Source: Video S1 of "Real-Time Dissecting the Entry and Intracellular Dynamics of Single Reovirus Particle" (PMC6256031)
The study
The authors label a non-enveloped fish reovirus, Scophthalmus maximus reovirus (SMReV), with quantum dots and follow single particles in living grass carp fin (GCF) cells, alongside inhibitor tests and electron microscopy, to study how the virus enters and moves within cells.

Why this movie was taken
It is a two-colour recording of virus and clathrin in a live cell without inhibitors. Red is biotinylated SMReV bound to streptavidin quantum dots; green is EGFP fused to clathrin light chain, transiently expressed, marking clathrin clusters. Where the two overlap the signal looks yellow. Imaging was by spinning-disk confocal microscope with a 100x objective at 25 °C. The file is one small cropped panel of 201 frames, with no printed clock, labels or scale bar. Playback is 5 frames/s; the real frame interval is not stated. The matching figure shows time points from 0 to 288 s, but it is unsure whether the movie covers exactly that span.

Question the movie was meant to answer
How do the position and movement of a single virus particle relate to the clathrin signal over time, if at all?

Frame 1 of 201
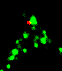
A grass carp fin cell displays its clathrin through EGFP fused to the light chain, while a single quantum-dot signal marks the reovirus, SMReV. Clathrin triskelia assemble into a lattice that, with adaptor proteins, gathers receptors and bends the plasma membrane into a pit. In other cells, dynamin cuts the pit free and Hsc70 with auxilin strips the coat, usually within a minute or two, so a virus taken up this way should gain clathrin signal and then lose it as it moves inward. A non-enveloped virus cannot fuse with the membrane, so it must be engulfed first and breach a membrane later. The movie tests whether this particle follows that sequence.

At the start, the virus lies against the flank of one of the largest clathrin clusters, and the two signals overlap only along their shared edge. The particle is therefore beside clathrin, not clearly enclosed by it. It may be docking at a pit's margin or merely lying nearby, since blur can make close neighbours overlap. The other clathrin clusters, small and large, carry no visible virus. The larger ones exceed a single pit and are probably grouped pits, flat plaques or clathrin on endosomes or the Golgi. One frame cannot show whether the virus is still outside the cell.

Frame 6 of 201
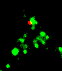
The virus stays beside the same clathrin cluster while clathrin elsewhere in the cell rearranges. The two signals still overlap only along their shared edge, so the particle shows neither engulfment nor departure. The cluster's outline becomes smaller and more irregular, but this alone does not show uncoating. The lasting contact makes a chance passing encounter less likely, though it could still be tethering or simple proximity.

Away from the virus, two neighbouring clusters in the lower group merge into one rounded body. Another cluster shifts and stretches toward its neighbour, leaving a small remnant behind, while the large one opposite loosens into a mesh. Flat plaques, which in other cells are held firmly by adhesions, would not be expected to travel like this. Much of this clathrin is therefore probably on mobile endosomes or Golgi-derived carriers, although out-of-focus movement could mimic merging or dispersal. Contact with clathrin therefore need not mean the virus is at a surface pit.

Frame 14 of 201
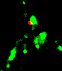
The virus remains tethered to, or confined beside, its clathrin cluster while other clathrin-bearing structures travel and change shape. The particle barely moves, and its overlap with clathrin reaches briefly farther inward before returning to the shared edge, which is no more than flicker. The cluster draws into a smoother, tapered body without surrounding the virus, so there is still no sign of engulfment or coat loss.

Farther away, the large rounded body first extends a lobe toward a faint chain of clathrin, then narrows into a rod and shifts the opposite way, with weak signal trailing behind. Motors pulling an endosome along microtubules could do this, as could several carriers lining up or a body tilting through focus. Beyond the virus, a faint clathrin spot flickers almost in place, and in the last two frames a second spot beside it jumps outward while the first stays. A fast, motor-driven carrier could do this, but two steps are too few to exclude separate spots entering focus. Compact spots nearby hold their places, so whole-cell drift is unlikely. This strengthens the view that much of this clathrin is on internal membranes.

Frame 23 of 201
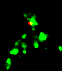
The clathrin-bearing compartments are now dividing and condensing, while the virus keeps its place against the same cluster. The rod-shaped body gathers into a rounded one, drawing out a thin tail toward a neighbouring spot. The tail then separates, and its clathrin ends up beside or joined to that spot. This sequence of tubule, neck and detached piece is probably an endosome shedding a carrier, since in other cells clathrin marks sorting endosomes that do this. Separate structures sliding past one another could look similar. The loose mesh nearer the virus also resolves into two compact bodies, so its earlier spreading was not permanent disassembly.

Another clathrin structure appears next to the virus's cluster, briefly touches it, then fades to wisps, perhaps delivering membrane or simply leaving focus. Overlap covers more of the particle at the end, but similar increases have reversed before, and part of the virus still lies outside. Engulfment is not yet shown.

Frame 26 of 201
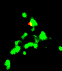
Clathrin-bearing compartments are now linking up, while the virus stays at the edge of its own cluster. A new clathrin body appears between two separate ones, the three line up, and then their signals join into a continuous arc. Endosomes meeting and fusing, or a tubular sorting network coming into focus, could produce this; bodies packed closer than the microscope resolves would look the same. The fast appearance of the middle body favours a carrier arriving or rising into focus over a coat assembling from nothing.

The fragment that brushed the virus's cluster gathers into a compact, separate spot, so its fading to wisps was not lasting loss. The virus's extra overlap recedes to the shared edge, giving no support for engulfment.

A second quantum-dot signal appears for a single frame, well away from clathrin, then vanishes. It is probably a loose virus or free quantum dot diffusing through focus, or one blinking, and is not evidence that the tracked particle moved.

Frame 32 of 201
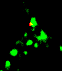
The clathrin-bearing compartments are rounding up after contact, while the virus stays at the edge of its cluster. The three-part arc breaks almost at once: its outer body separates, but the other two stay joined and contract into one oval. That lasting union fits fusion of two endosomes, whereas the third contact was only a brief touch or unresolved proximity. The elongated body nearby likewise shortens steadily into a sphere, as its hooked extension thins to a faint arc. Membrane tension rounding a vacuole after its tubule detaches could explain this, though tilt could contribute. Wisps beside the large cluster gather into a lobe on its flank, probably carriers joining it.

The compact clathrin spot beyond the virus scatters into faint wisps within about a frame. Such a sudden loss could be uncoating or departure from focus.

The virus's own cluster keeps its coat, and the particle neither sinks in nor leaves. Another single-frame quantum-dot flash, far from clathrin, again suggests a stray particle or quantum dot, not movement of the tracked virus.

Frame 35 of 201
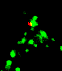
The virus's clathrin-bearing compartment is now remodelling along its length, but the particle stays at its flank. The cluster first narrows outward into a neck and meets the spot on its opposite side through a short stalk. A faint chain then briefly bridges the neck to clathrin farther out. The chain vanishes, leaving a rounded lobe on the neck, while the spot separates again. A tubule exchanging carriers with an endosome could do this, as could unresolved carriers passing. The virus follows neither the lobe nor the spot, and its overlap shrinks back to a narrow edge strip, so it is probably not cargo in either.

The large cluster's flank lobe pulls away and loosens into a mesh, so the joining I suggested earlier did not last. The faint arc condenses into a two-part body, perhaps a shed tubule breaking into carriers or returning to focus. Clathrin is thus repeatedly redistributed without visible engulfment of the virus.

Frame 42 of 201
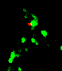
The virus's clathrin-bearing compartment keeps a stable core while its outer extension is remodelled, and the particle stays with the core. The lobe on the neck first broadens, then dims and nearly detaches, and finally returns as a thin, curved strand. A tubule shedding and regrowing, or swinging through focus, could do this. The spot on the opposite side reattaches and mostly stays joined, so its earlier separation was brief. The virus still overlaps clathrin only at its edge, with no sign of engulfment or coat loss.

Among the farthest bodies, one stretches toward its neighbour, meets it and remains attached, probably docking as endosomes do before fusing, though they still look like two. Nearby, another body lengthens and a beaded strand appears, then breaks; one fragment ends up against the pair. This resembles a tubule dividing into carriers, although separate carriers could line up similarly. The large cluster's mesh flickers, then largely disappears, leaving a compact body, through retrieval, uncoating or loss of focus.

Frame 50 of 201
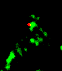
The virus keeps its place at the flank of its cluster while other clathrin-bearing compartments lose or redistribute their coats. A rounded body without virus shrinks steadily over several frames, leaving only faint traces. This graded loss fits uncoating or fragmentation, though slow sinking out of focus would look the same. The compact body left when the large cluster's mesh vanished also dwindles, as faint clathrin strands spread between it and the central pair and then gather into a lobe against that pair. Tubules or small carriers may be moving membrane between them, but this transfer is inferred.

The docked far pair becomes a continuous column and gains a third segment, supporting fusion or tight tethering. The fragment beside it swells into a bright body, then scatters into wisps.

The virus's cluster keeps its core while its outer strand breaks off, briefly reconnects and separates again. The overlap deepens, then returns to a narrow edge, again without engulfment.

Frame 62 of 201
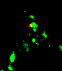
The virus holds its edge contact while its clathrin-bearing compartment exchanges or reshapes material on two other sides. The outer strand returns as a lump against the core, separates into a compact spot, and is briefly approached by a thin clathrin stalk. The opposite spot thins, detaches and dims, then reforms and reattaches. This back-and-forth suggests a persistent endosome with short-lived tubules or docking carriers more than one maturing pit, though focus shifts could contribute. The virus and core shift slightly together, but so does the central rounded body, so this may be cell drift rather than joint transport. Overlap fluctuates without enclosure.

In the far column, the upper two parts condense into one lasting body, supporting fusion. The third repeatedly separates and rejoins, so tethering now explains it better. Near the central pair, clathrin spreads into a mesh, then mostly fades, while an outer strand and spot merge into one elongated body.

Another brief quantum-dot flash near a distant spot leaves the tracked particle unmoved.

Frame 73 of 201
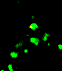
The virus now sits deeper in its clathrin-bearing compartment's signal, while the opposite spot is drawn into or lost beside the core. Overlap spreads across most of the particle and, unlike earlier brief increases, largely persists, although a bare outer rim remains. The virus may be entering a coated domain or being partly covered by the remodelled compartment; overlap in projection cannot prove enclosure. The core keeps strong clathrin, so there is no sign of uncoating. Virus and core shift together slightly while the central body holds its position, making whole-cell drift a weaker explanation than I suggested. The outer spot dims to a faint remnant, without carrying the virus away.

Elsewhere, the elongated body rounds up and separates from its tethered neighbour, as a vacuole might when a tubule detaches. The central body enlarges as its neighbour makes contact, suggesting docking or fusion. Nearby, a mesh condenses, then disperses as a compact spot brightens beside it, possibly carrier formation or movement through focus.

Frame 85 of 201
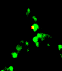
The virus keeps the deeper overlap it has gained, with a brief dip. Clathrin covers up to about nine-tenths of its signal early in the interval, falls to about half midway, and is back at roughly two-thirds by the end, close to where the interval began and well above the first part of the movie. A bare outer rim nearly always remains, so the particle is sitting deeper in the compartment's margin rather than being progressively engulfed. Remodelling of the coated compartment beneath a tethered particle could produce the dip, as the core rounds up and keeps its clathrin. Virus and core shift slightly together, still physically associated; the central body shifts a little the same way while the distant flank body does not, so local cytoplasmic movement could contribute.

The central body quickly extends a lobe toward the virus's compartment, but the lobe instead links with the clathrin mesh at its side, forming a branched chain. Tubular endosomes connecting, or carriers clustering, could produce this. Farther away, a faint mesh condenses into a bright body within a few frames, then dims and spreads. Coat assembly and loss fit, as does passage through focus; either way, it happens without the virus.

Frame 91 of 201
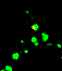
Two clathrin-bearing compartments without virus now appear to fuse. The dim, spread body regains signal, moves to its brighter neighbour, touches it, and joins it in an elongated body that rounds into one larger sphere within about a frame and stays that way. Contact, union and rounding in that order are what endosome fusion would produce, although overlap in depth remains possible. If this is the body whose dimming I offered as possible coat loss, its recovery makes focus change or brief spreading likelier.

The branched chain breaks instead: the central body retracts to its small attached partner, while the freed pieces align into a rod, separate again, then condense into a larger body. Tubule scission followed by regrouping of its fragments would fit.

The virus takes part in neither event. It settles deeper, with clathrin over about four-fifths of its signal on average. In some frames thin clathrin signal reaches across its outer rim, and in others the rim is bare again, so the cover is still unstable. The core keeps its clathrin as the outer strand fades to traces. The virus's tether thus outlasts the turnover around it.

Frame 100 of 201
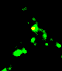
The virus now overlaps clathrin across its whole area, while its compartment reaches out to neighbouring membranes. The last bare part of the outer rim disappears early in the interval, and from then on clathrin signal lies over all of the particle, which still sits at the compartment's edge. The quantum-dot signal keeps about the same size, so this gain is not simply the virus fading at its margin. The particle may be settling into a coated recess or being covered by a remodelling compartment. Projection cannot prove enclosure, and the core gives no sign of uncoating.

The compartment briefly gains a lobe facing the flank body, loses it, then links to that body by a thin chain. Meanwhile the flank body disperses into a mesh and gathers again into a rod, as a tubular endosome might when it reorganises or passes through focus. The virus stays at the opposite side, apparently uninvolved.

Farther away, a small clathrin spot moves stepwise to another, joins it, and the pair docks against a large body that stretches toward them. This directed approach suggests motor-driven carriers meeting an endosome; fusion is not yet shown.

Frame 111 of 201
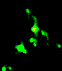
The virus now lies within its compartment's clathrin signal, with clathrin visible on every side for the first time. For most of the interval the particle is fully overlapped but flush with the compartment's outer edge; it reaches an inner position only in the last frames, as its signal becomes smaller and irregular. The virus may be moving into a coated recess or lumen, or membrane may be covering it from above or below, and a smaller signal is also easier to surround. So brief a surround cannot prove enclosure, and the coat gives no sign of loss.

The compartment loses its chain to the flank body early, then extends a long strand outward almost to a distant clathrin body, probably as a tubule or aligned carriers. The virus stays in the core.

Elsewhere, the docked small body separates from the large one, reattaches and ends up almost absorbed, so reversible tethering precedes possible fusion. The large body also draws out a tailed piece on its other side, which comes free, moves away over a few frames and is lost near another clathrin body, as a shed carrier might. Faint clathrin near the central body condenses into a strand, then an arm joins it to its partner, as tubular carriers might.

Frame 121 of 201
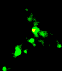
The virus stays wholly overlapped by clathrin throughout this interval, but the complete surround is not stable. Clathrin borders it on nearly all sides again briefly, then the particle ends at the compartment's flank, still covered to its outer edge. It may occupy a coated recess or lie above or below the membrane. The core keeps its coat, so uncoating is not seen.

The compartment meanwhile remodels around it. The outer strand loses its tip, curves into a hook, then thins as clathrin gathers into a separate body that later dims, as a tubule shedding a carrier might. The opposite lobe probes toward the central body without lasting union, and the flank body's mesh finally makes contact. The virus follows none of these.

The small body I described as almost absorbed separates, touches again and finally moves clear, so that contact was tethering or overlap, not completed fusion. Its large neighbour then quickly narrows and frays, through reshaping or tilt.

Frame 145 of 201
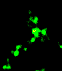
The virus's compartment becomes a hub and meets the central body, while the virus stays inside its clathrin signal in the longest complete surround so far. The particle first sits at the flank, fully overlapped but flush with the edge, then in the last third of the interval shows clathrin on every side through the end. The surround begins as the quantum-dot signal shrinks to about half its earlier area. Movement into a coated recess or lumen would fit, as would membrane spreading over it, but dimming dots or loss of focus would also leave a smaller spot that is easier to surround. The coat is still present, so complete uncoating is not seen.

An arm from the central body meets the compartment, thickens into a neck, then narrows but stays in contact, outlasting earlier probes. The compartment and virus, which have been creeping toward that body together, no longer advance, as docking would explain. The flank body merges with the compartment's signal and separates to a thin bridge, suggesting tethering or transient tubular exchange. The virus enters neither neighbour.

Farther away, the frayed large body rounds up, then pinches into two joined lobes, as a dividing endosome might.

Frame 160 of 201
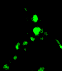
The virus's quantum-dot signal flickers while its compartment keeps its clathrin. The signal shrinks to a small speck, vanishes twice and returns each time, lies nearer the margin at one point, and is absent again at the end, with no virus seen leaving. Each return is in nearly the same place in the core, so blinking of dimming dots, or the particle hovering at the limit of focus within or behind the compartment, is the likeliest cause. Capsid disassembly cannot be inferred, and the classic order, coat shed before virus moves on, is not seen.

The compartment's hub-like contacts prove short-lived. Both neighbours detach early; one then breaks into strands and remnants, while the other dims and partly recovers. A third body briefly connects by a thin stalk, lets go and rounds up, as after tubule retraction or scission. The core meanwhile becomes more compact.

Farther away, the two lobes of the large body come apart and one scatters into a chain of small pieces within a few frames, through fragmentation, uncoating or focus loss. Another body extends a thin strand that persists, probably a tubule or aligned carriers.

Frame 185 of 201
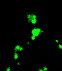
The virus is still with its clathrin-bearing compartment, so the disappearance I described was temporary: its quantum-dot signal returns, vanishes, returns again, shrinks to a point and is absent at the end. Each reappearance lies within the same part of the core, with clathrin all around, and no particle is seen leaving. Quantum-dot blinking or small movements through focus explain this better than release or capsid breakdown. The particle is probably held in or against the compartment, which keeps its coat, so uncoating has still not accompanied any inward step.

A small neighbouring body is bridged to the core, separates, then returns, broadens its contact and stays joined by a neck, suggesting docking or early fusion. On the other flank, a strand extends, fragments, regrows and shortens, as tubules do. The virus enters neither.

Across from that docked body, a rounded compartment without virus frays, stretches and spreads into a mesh, through tubulation or tilt. The distant strand I called persistent breaks into two pieces, as a tubule undergoing scission might.

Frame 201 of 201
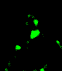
The virus's compartment absorbs, or completely overlaps, its small docked neighbour while keeping its clathrin coat. The neighbour first almost separates, then rejoins through a neck that broadens until both form one wedge-shaped body. This gradual merging favours endosome fusion, though only the last frames show it without a neck, and overlap in depth remains possible.

The virus's quantum-dot signal reappears inside the core as a faint speck, and for a few frames lies right at the margin facing the frayed compartment as that edge shifts. It then vanishes, flashes once more and is absent in the last two frames. No particle is seen leaving, so blinking or focus change remains likelier than release. The movie thus shows edge contact giving way to lasting overlap, but neither definite engulfment nor coat loss before the virus moves inward.

The frayed compartment condenses as its mesh separates and fades, probably by shedding tubules. Farther away, a compact body vanishes abruptly, through uncoating or focus loss. The divided distant strand reconnects, weakening my scission reading.

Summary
Clathrin bends membrane into pits at the cell surface and also coats sorting membranes inside cells. In this grass carp fin cell, one reovirus stays with one clathrin-bearing compartment whenever its signal is visible. The real frame interval is unstated; if the movie matches the 0–288 s figure, each frame is about 1.4 s.

The virus first touches the compartment's flank, with a little under half of its signal over clathrin (frames 1–62, roughly the first 90 s). Overlap steps up to about 70% from frame 63 and holds there apart from a short dip near 81. It averages about 83% over 86–91 and is complete from 94 onward. Clathrin first surrounds the virus in projection at 110–111, then continuously from 137 to 150. The quantum-dot signal declines over the movie to a small part of its starting amount; it flickers from about 150 and is absent at 151, 154, 160, 173, 185, 198 and 200–201. Virus and compartment creep together toward a central clathrin body, by more than two virus-spot widths in all, while bodies elsewhere do not follow. The advance levels off around frame 130, when the two bodies meet.

Meanwhile, clathrin-bearing bodies extend strands, touch, separate and sometimes merge, behaving more like endosomes than single surface pits. One neighbour merges with, or overlaps, the virus's compartment by 201.

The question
The movie answers this partly. Virus and clathrin stay closely associated, moving from edge contact (1–62) through deeper, fluctuating overlap (63–93) to complete overlap (94 on) and clathrin on all sides (111, 137–150). The overlap gain up to 94 occurs while the virus signal keeps its size, so it reflects a real change in relative position. The later lasting surround begins as the signal shrinks, which makes it weaker evidence of inward movement. Shared displacement that other bodies do not follow suggests physical linkage, although local cytoplasmic movement could contribute.

The movie does not show a pit assembling around the virus, a vesicle pinching off, or coat loss before inward movement. In other cells, dengue virus joined an existing pit, gained clathrin and then lost it within seconds (PMC2592694); here clathrin is present from frame 1 and still there at 201. The clathrin display is largely saturated in this compartment, so partial gain or loss of coat would be hidden. Single-plane projection cannot separate enclosure from stacking in depth. Clathrin-mediated entry is therefore compatible with the movie but not demonstrated.

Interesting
1. Large clathrin bodies tubulate, tether and apparently fuse (frames 85–91 and 185–201). They may be sorting endosomes or Golgi-derived membranes, or clusters exaggerated by light-chain overexpression. I am moderately confident that many are internal. Rab5, Rab7 and Golgi markers, TIRF imaging and endogenous tagging would test this.

2. The virus stays with the compartment's core while strands and lobes come and go (frames 35–121). The cell may retain the particle in a vacuolar domain and exclude it from recycling tubules. My confidence in retention is moderate, in sorting low. Imaging transferrin alongside the virus, with correlative electron microscopy, would test it.

3. The virus signal declines, then vanishes and returns repeatedly in nearly the same place while the coat persists (frames 145–201). Fading or blinking dots, or slow movement out of focus, are likeliest; capsid breakdown is least supported, and the signal never clearly divides into separate spots. Fast z-stacks and a second, non-blinking capsid dye would distinguish these.

